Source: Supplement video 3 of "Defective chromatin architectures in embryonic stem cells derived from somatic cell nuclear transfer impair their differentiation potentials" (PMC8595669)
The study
The authors derive mouse embryonic stem cell lines from blastocysts made by somatic cell nuclear transfer (cumulus cell nuclei put into enucleated oocytes; lines NT5 and NT6) or by fertilization (lines F35 and F40). They compare chromatin accessibility, 3D genome organization and differentiation between them.

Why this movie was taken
The lines were differentiated as embryoid bodies (EBs), and day 10 EBs were examined for spontaneous beating, a sign of cardiomyocytes, which arise from mesoderm. This movie shows a day 10 EB from the nuclear transfer line NT5; companion movies show F35, F40 and NT6. It is a single panel that looks like transmitted light, with no fluorescent marker described. The EB is larger than the field, so its top and bottom edges are cut off. The printed bar reads 100 pixels, not a physical length. Frame interval and duration are not stated, and no clock is printed.

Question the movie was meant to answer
Does this EB show any spontaneous movement during the recording, and if so, where and with what pattern over time?

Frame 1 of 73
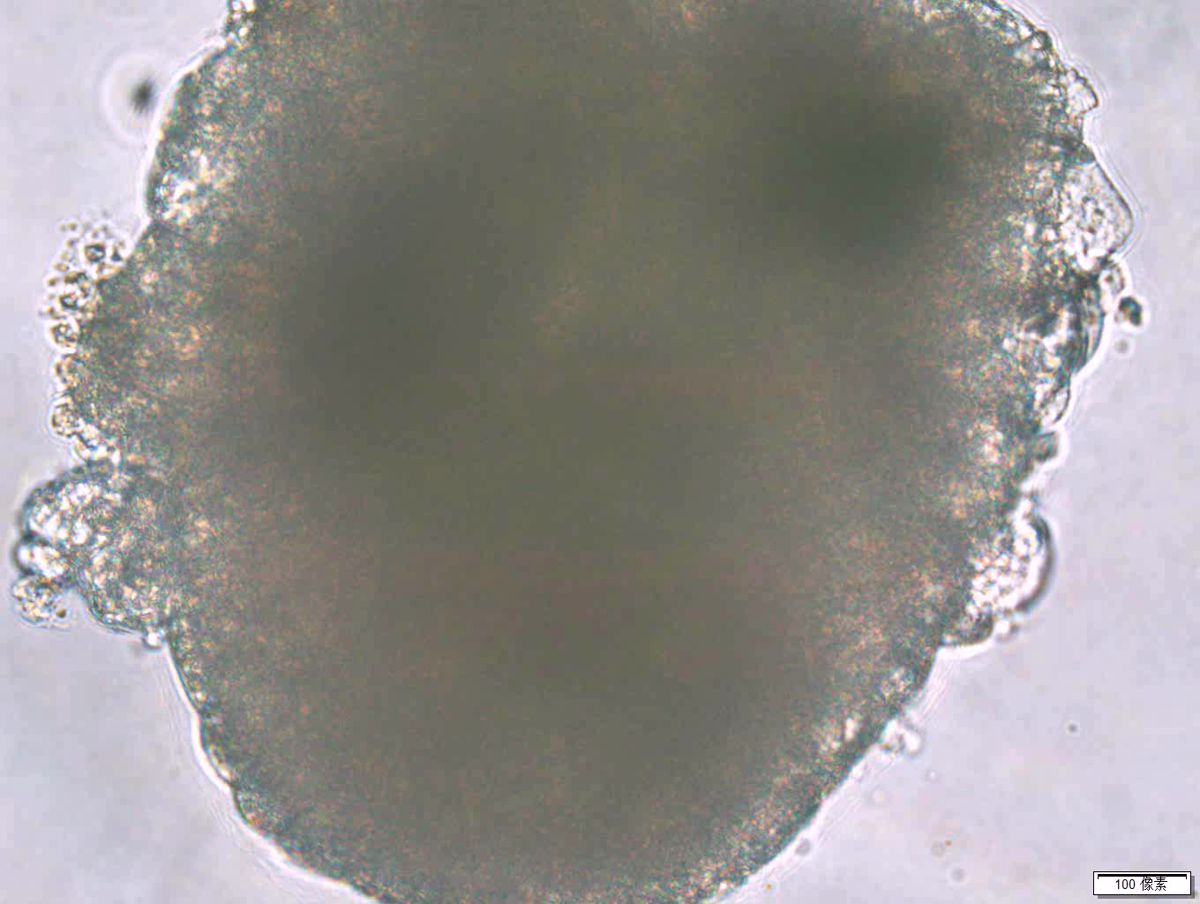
The embryoid body (EB) is a free aggregate of differentiating mouse embryonic stem cells, here ten days out from pluripotency and derived from the nuclear transfer line NT5. In EBs generally, an outer endoderm-like layer encloses a mixed interior where mesoderm can form and give rise to cardiomyocytes. Such cells fire spontaneously: membrane pacemaker currents and calcium release from internal stores trigger action potentials, calcium activates actomyosin in the sarcomeres, and gap junctions spread each beat so that a patch shortens and relaxes together, tugging on its neighbours. The recording asks whether this EB contains such a patch; rhythmic, repeatable displacement would support it, whereas slow drift would not.

At this moment the tissue is a thick, compact mass that blocks most transmitted light, with two denser regions inside, perhaps packed or dying cells. Its lower flanks are bounded by a smooth, continuous rim, probably a cohesive surface layer, while the sides carry translucent, vesicle-like outgrowths and loose rounded cells, possibly fluid-filled cysts and shed or dying cells. Cardiomyocytes cannot be recognised without a marker, and one frame cannot show contraction or its phase, so this contour serves as the reference for later movement.

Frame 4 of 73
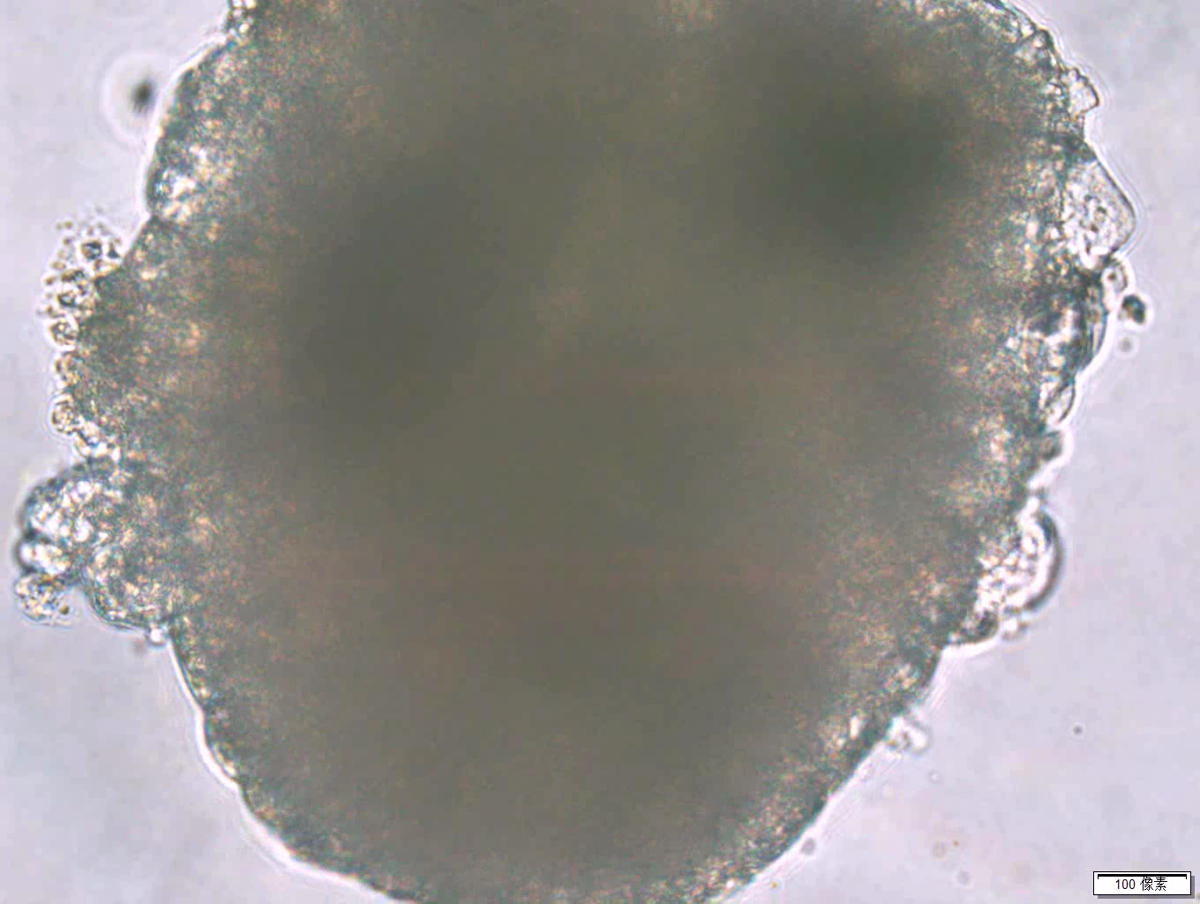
The EB is deforming, the first sign that this tissue may be generating force. After a still first step, its lower left flank moves inward and upward over frames 2 to 4 while the vesicle-like outgrowth on the opposite flank is carried outward, each by less than 1% of the EB's width. The rest of the visible rim joins in more weakly: the loose cells on the upper left move outward and upward a little under half as far as the lower left flank, and the upper right margin moves outward about a third as far as the outgrowth. Parts of one rim moving in different directions cannot be a simple stage shift or rigid sliding.

At mid-height the two sides move slightly apart, so the visible EB widens a little while it is displaced. Tissue that keeps its volume would do this if a hidden patch shortened along the line of sight or in the part outside the field, but that is a guess. The outgrowth keeps its shape and is probably a passive passenger. A free particle off the right flank moves outward nearly as far, slightly later, so it may be dragged by displaced medium, although an outside current could move both. Relaxation and a repeat are still needed to call this a beat.

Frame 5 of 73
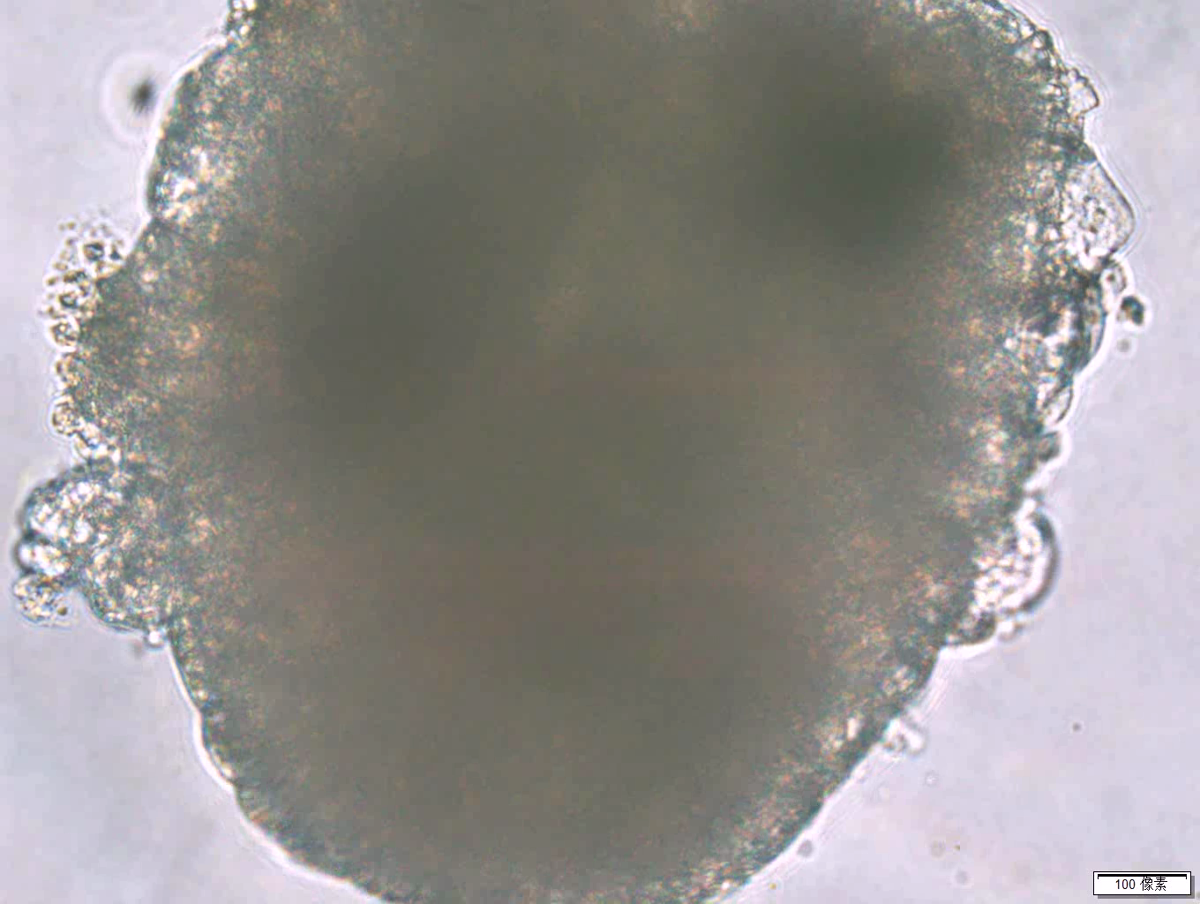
The EB is now recoiling, which makes the earlier pull look like a brief contraction followed by relaxation. Within one frame step the lower left flank springs back outward and downward and the vesicle-like outgrowth opposite returns toward the core, each by a little over half of its displacement, so relaxation is fast but not yet complete. The upper left cells and the upper right margin return too, by smaller amounts, so the whole visible rim takes part with the largest excursions lower down and on the right flank.

If cardiomyocytes drive it, this phase would fit calcium being pumped back into internal stores, myosin letting go of actin and the stretched surrounding tissue recoiling elastically. Both lower flanks move the same way in each phase, so the lower EB sways with almost no narrowing; the contracting patch may lie deep inside or beyond the cut-off edge. A pulse of medium could also rock it, and the nearby free particle again shifts slightly. One out-and-back movement fits a beat, but rhythm still needs a repeat.

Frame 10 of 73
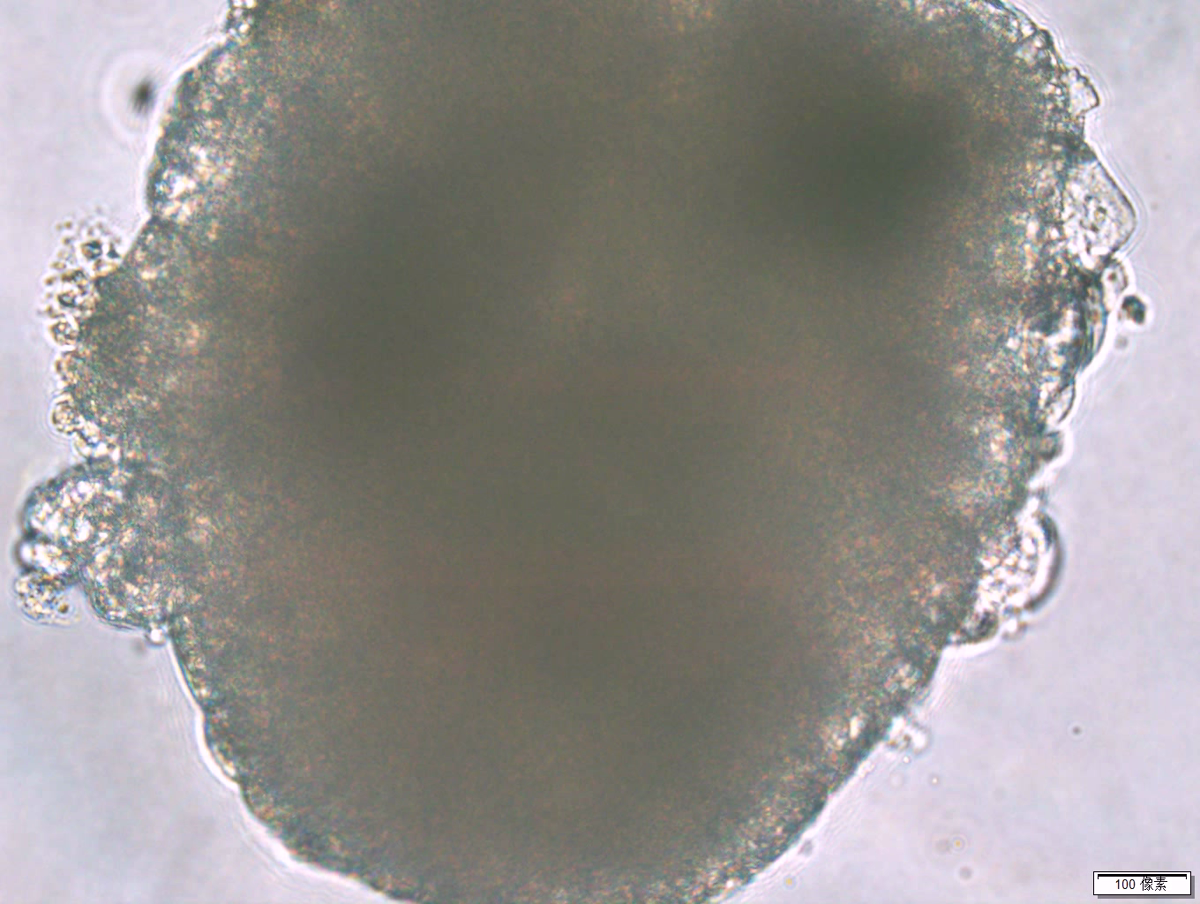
The EB is pulling again after a pause, and this first repeat makes spontaneous beating the better reading. The recoil of the first pull tails off over frames 6 to 9. By frame 10 the lower left flank is again inward and upward and the vesicle-like outgrowth opposite is outward, by the same amounts as in the first pull, with the upper left cells again moving outward and upward by less than half as much. The same amplitude along the same path suggests that the same hidden patch is loading the same mechanical attachments.

If cardiomyocytes drive it, the quiet phase would be diastole: pacemaker cells drift slowly toward threshold while calcium stores refill, and the next action potential then starts an abrupt shortening. The free particle beside the right flank moves outward about as far as the tissue, so it cannot exclude a pulse of medium there. A single broad current would, however, hardly push the upper left cells one way and the right flank the other. The two displaced positions are six frames apart as numbered, but one interval cannot establish regularity, and this second pull has not yet been seen to relax.

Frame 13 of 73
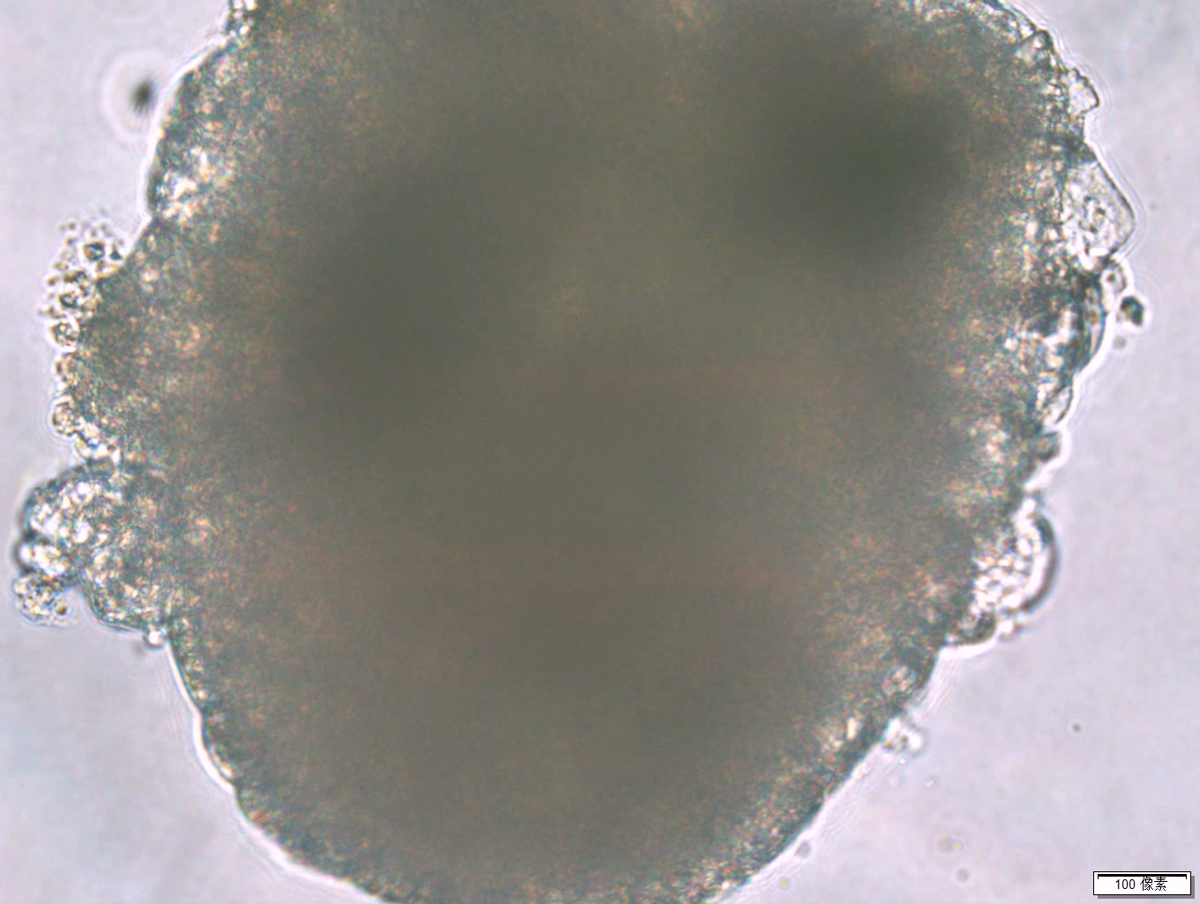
The second pull is relaxing: by frame 13 the lower left flank has moved back outward and the vesicle-like outgrowth opposite has swung back toward the core by more than half, with the last part of the recoil still to come. Frames 10 to 12 are one repeated picture, so the apparent held contraction is not physiology. The tissue at frame 13 is as far relaxed as it was at frame 5, one step after the first displaced position, so the repeated picture probably belongs to the end of its three-frame slot. The two pulls would then peak about eight frames apart, and the second stroke would be as brief as the first.

On the right flank, the small bump above the outgrowth moves farthest and the upper right margin least, so the excursion is greatest around mid-height on this side and fades toward the top. The free particle stays outward while the tissue returns, which argues against a current carrying both. If cardiomyocytes are responsible, calcium is probably being cleared from their cytosol and cross-bridges are detaching, so that stretched neighbouring cells and matrix pull the tissue back. The contractile patch remains hidden, and further beats are needed to judge its rhythm.

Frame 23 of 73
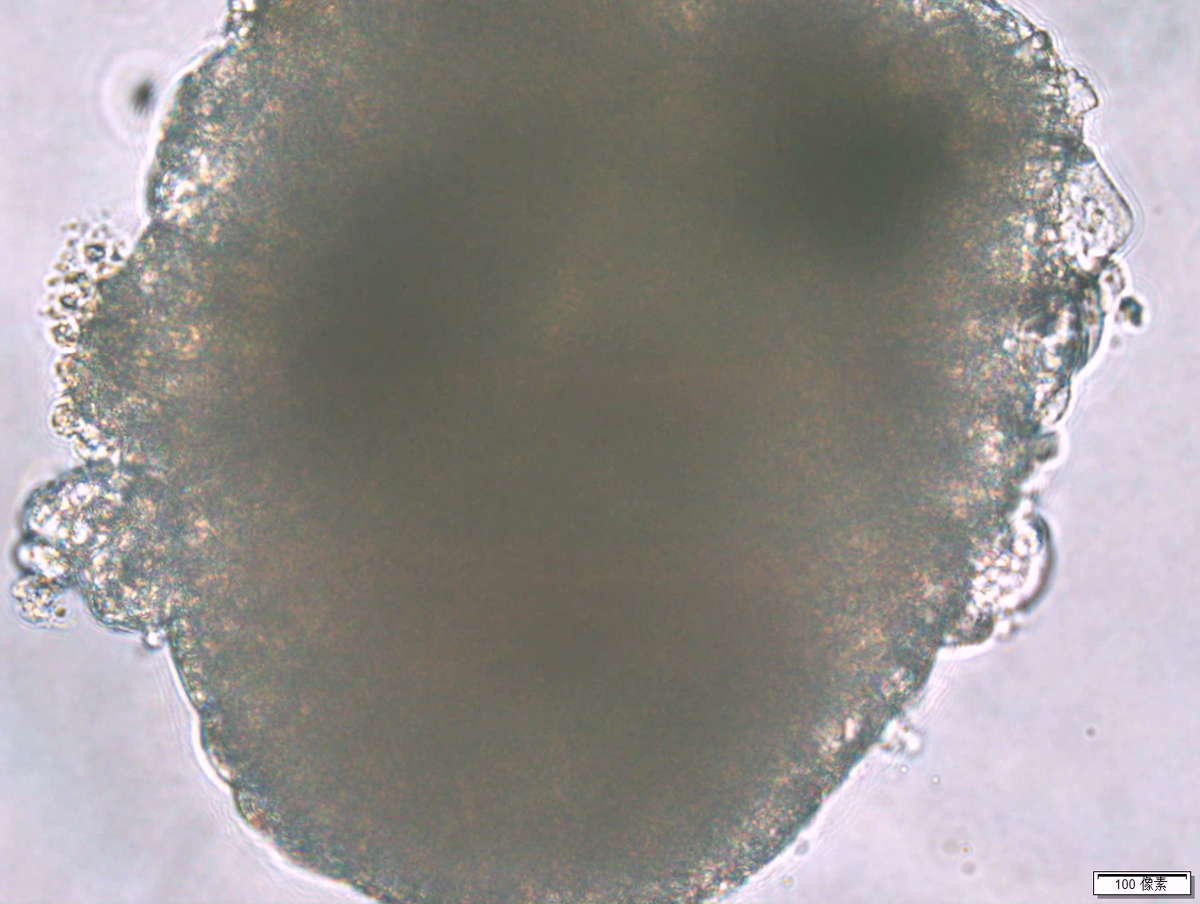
The EB completes a third beat in this interval. The recoil of the second pull finishes by frames 14 and 15 and the tissue rests through frame 18. At frame 19 the lower left flank is again inward and upward and the vesicle-like outgrowth outward, at about four fifths of the earlier displacement, and by frame 20 both are back at rest, where they stay to frame 23. The upper left cells again shift outward and upward by a smaller amount. Frames 20 to 22 are one repeated picture, so the return from frame 19 may have taken up to three frame intervals; the smaller stroke may be a peak caught off its maximum or a slightly weaker beat.

Placing the second peak near frame 12, the pulls now fall near frames 4, 12 and 19, spaced eight and seven frames apart. If cardiomyocytes drive the motion, this begins to look like a pacemaker firing at a steady rate, with each impulse spreading through the patch. The free particle off the right flank steps outward around the beat and does not return, so slow drift of the medium is added to any drag by the tissue.

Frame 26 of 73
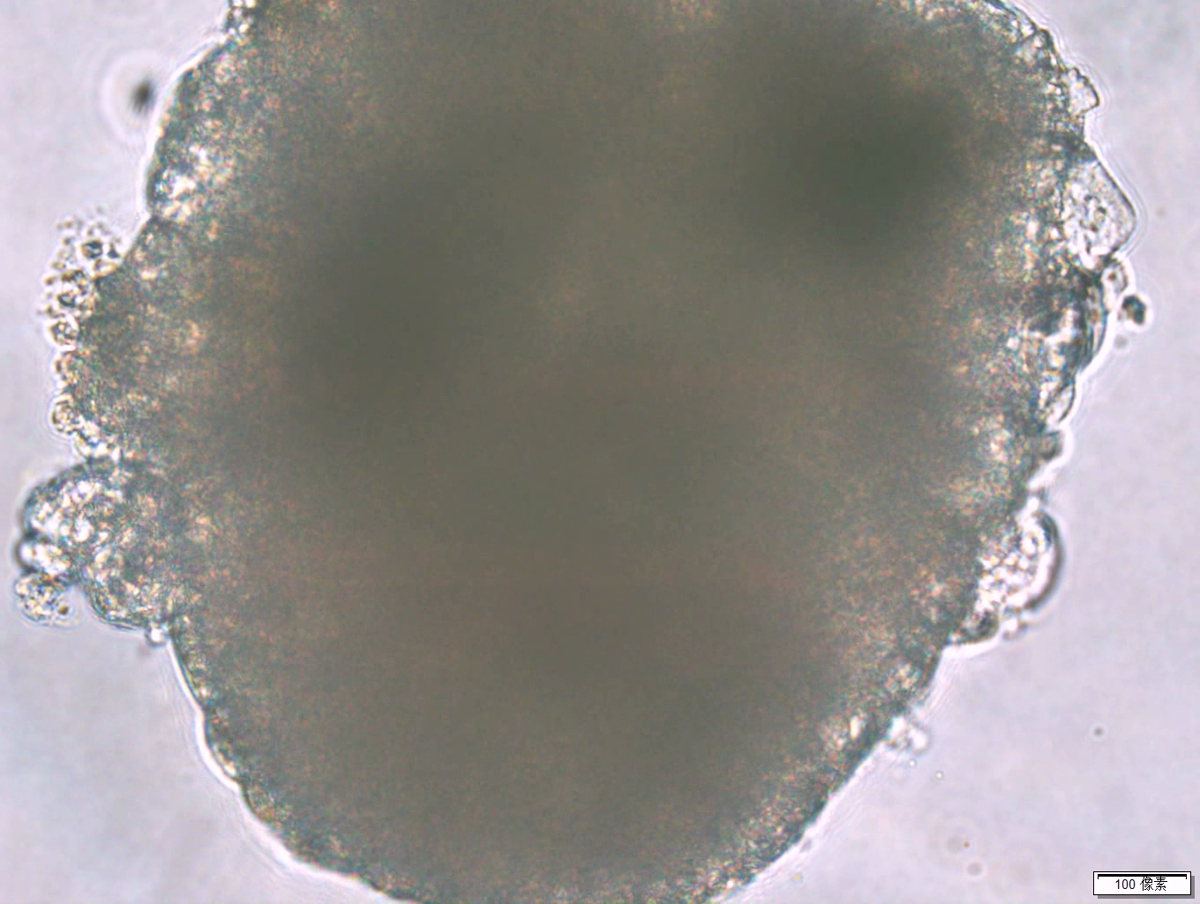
The EB is pulling a fourth time along the same path, seven frames after the third pull. The tissue rests at frames 23 and 24, begins to move by frame 25 and reaches the same displacement as in the first pull by frame 26: the lower left flank inward and upward, the vesicle-like outgrowth opposite outward, and the upper left cells outward and upward by less than half as much. The upstroke thus takes about two frames.

If hidden cardiomyocytes drive this, the repeated path and amplitude suggest a fixed patch recruited to a similar extent each time, and the third near-equal interval supports a regular pacemaker. In mouse embryonic stem cell-derived cardiomyocytes, the funny current helps set such a rate, since blocking it with ivabradine slows beating [PMC4575154]; nothing here reports that current. The free particle off the right flank moves outward slightly farther than the outgrowth, which fits drag added to drift but also a local current. Relaxation has not yet appeared.

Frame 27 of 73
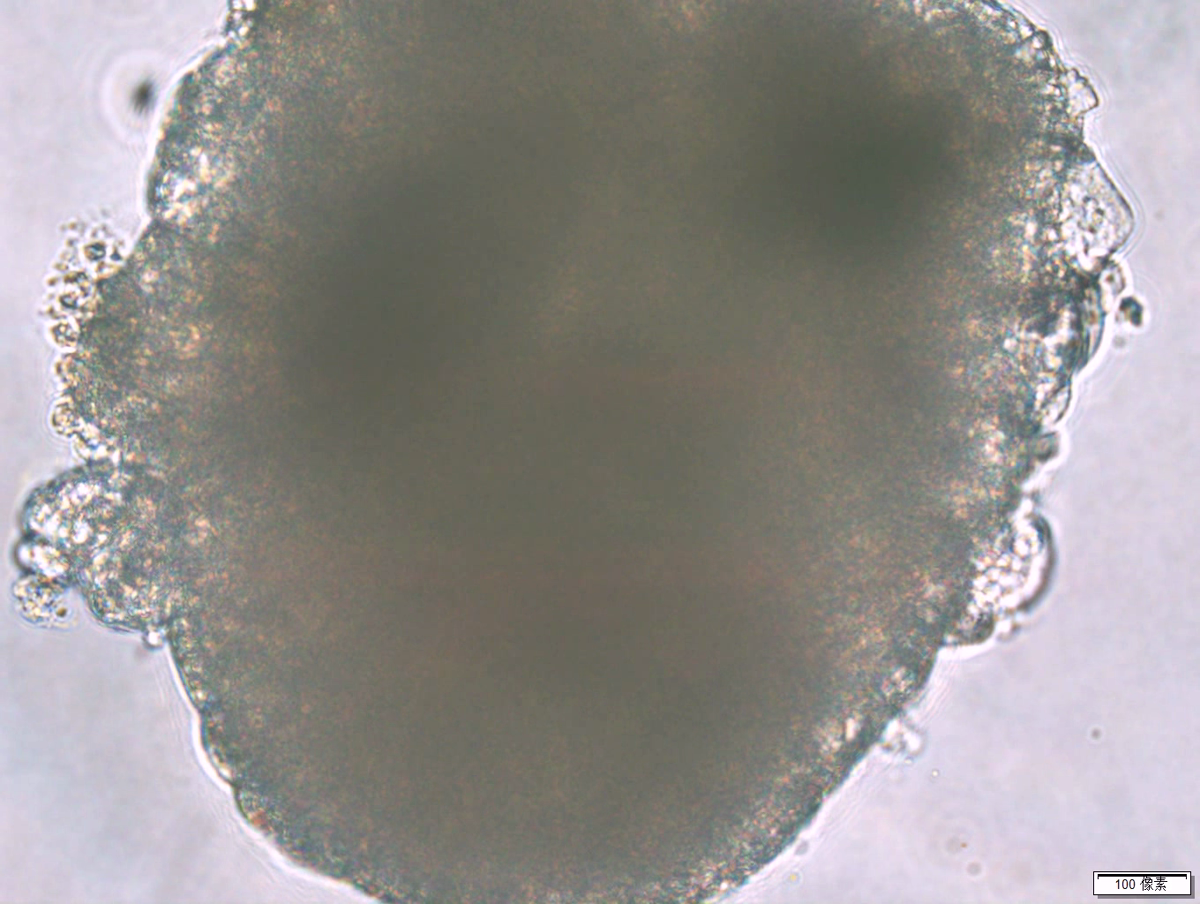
The fourth pull is now released: within one frame step the lower EB recoils by more than four fifths of its displacement. The lower left flank springs outward and downward and the vesicle-like outgrowth opposite returns toward the core, while the upper left cells settle back inward. On the right flank the small bump just above the outgrowth travels farthest and the upper right margin least, so the steadier part is the upper margin, and the swing is not confined to tissue below the outgrowth.

If hidden cardiomyocytes drive it, the beat ends in prompt calcium clearance and cross-bridge release, with stretched tissue supplying the elastic return. A brief stroke within a cycle of about seven frames leaves the tissue slack for most of the time. The free particle off the right flank also moves back inward, about half as far as the outgrowth. That smaller, in-phase motion fits medium dragged by the tissue, although a reversing current is not excluded.

